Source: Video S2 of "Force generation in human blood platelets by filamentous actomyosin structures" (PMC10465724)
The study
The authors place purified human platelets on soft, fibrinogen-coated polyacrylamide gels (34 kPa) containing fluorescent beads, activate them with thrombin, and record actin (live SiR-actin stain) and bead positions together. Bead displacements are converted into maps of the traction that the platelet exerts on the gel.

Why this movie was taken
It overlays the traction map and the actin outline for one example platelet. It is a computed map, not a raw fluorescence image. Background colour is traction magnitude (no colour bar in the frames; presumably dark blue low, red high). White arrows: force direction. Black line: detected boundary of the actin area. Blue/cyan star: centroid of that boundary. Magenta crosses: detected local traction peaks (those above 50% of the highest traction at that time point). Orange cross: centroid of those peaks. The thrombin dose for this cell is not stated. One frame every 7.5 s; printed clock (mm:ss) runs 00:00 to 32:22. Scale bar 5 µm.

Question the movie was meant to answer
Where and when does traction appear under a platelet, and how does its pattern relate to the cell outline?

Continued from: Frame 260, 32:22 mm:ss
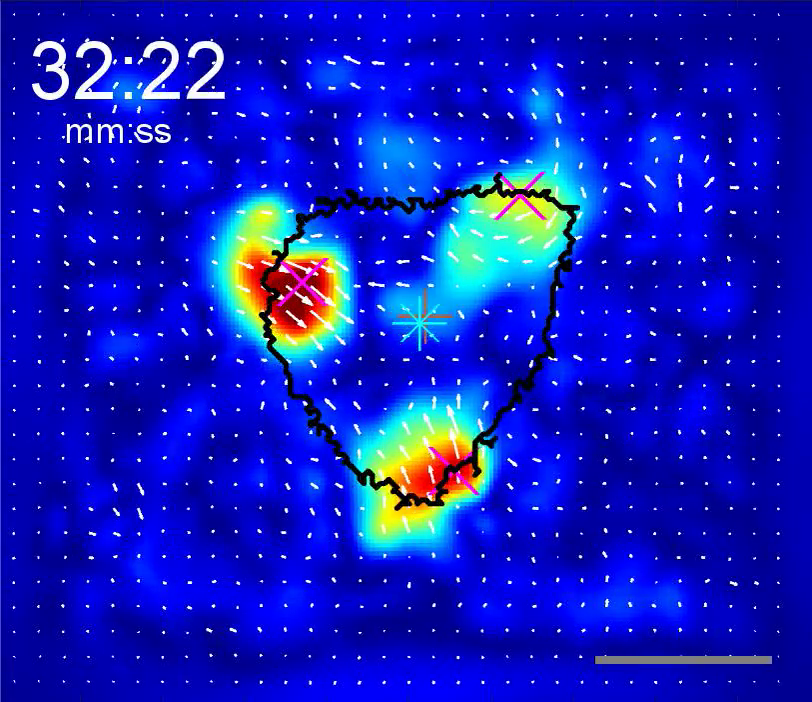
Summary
Thrombin-activated platelets probably pull through myosin IIA on actin linked by talin to αIIbβ3 integrins on fibrinogen; in other work, inhibiting myosin or αIIbβ3 lowers the force of platelet aggregates (PMC6416331). The movie shows the resulting gel traction and the actin outline, not these molecules. At 00:00 the platelet is attached, about 4 µm across, with no traction distinguishable from background. Inward traction converges by about 00:30 and clearly exceeds background at three marginal sites by 00:52. The platelet then spreads and contracts together: its corners advance toward loaded sites that barely move, and the outlined actin grows from 14 µm² at 01:00 to about 37 µm² at 07:37. Spreading slows but continues as the sides between the corners fill out, to about 46 µm² at 15:30 and 56 µm² by 28 minutes. Traction slows over the same period: it rises at all three anchors until about 15:30, then by smaller steps until about 24–26 minutes. The last minutes are a plateau, with slight easing at the upper-right anchor and no release by 32:22; in a clot, such persistence would keep fibrin tight.

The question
Traction appears within the first minute, soon concentrates at three separate sites near the platelet margin, points inward, and strengthens there for many minutes. The sites match the corners of the actin outline, while the centre stays weakly loaded. The match is not exact: early peaks lie outside the outline, actin later reaches or overgrows them, and inward traction still extends beyond the left and lower edges. The movie answers where and when clearly for this platelet (00:52, 04:52, 15:30, 32:22). It answers the relation to the outline only partly, because map smoothing and an actin threshold limit precision to roughly a micrometre. The paper's actin movie of apparently the same platelet carries a scale bar that would make all lengths about 14% shorter. One cell cannot show how typical this is.

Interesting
1. The anchors are chosen early and persist: between 04:52 and 32:22 the main peaks shift by less than about 0.7 µm. Early integrin clusters may fix the platelet's force geometry. In the companion actin movie, actin thins in the middle and brightens along the edges joining the anchors, as if tension ran along edge bundles. Confidence is high for stability, low for mechanism. Image labelled integrin or talin with traction, and test patterned fibrinogen.

2. Force and spreading slow down together rather than one stopping first, so one limit, such as actin supply or anchor strength, may set both. Confidence is moderate: strengths are read from colour without a scale, the left peak reaches the top of that scale by about 19 minutes, and part of the late outline growth may be edge detection, since the companion movie shows less. Plot total force against area, and compare Arp2/3 inhibition with myosin inhibition by blebbistatin, in a non-phototoxic form.

3. Traction persists about 1 µm beyond the outlined actin, including a left lobe marked as a separate peak in single frames at 12:30, 15:30 and 16:37 and repeatedly after 30:22. Early on, the companion movie shows dim actin beyond the left margin, which supports thin pulling protrusions; at the later lobe it shows almost none. Confidence in a protrusion is therefore moderate early and low late, because smoothing could explain the lobe. Add a membrane dye with TIRF imaging, and run the traction calculation on simulated forces confined to the outline.

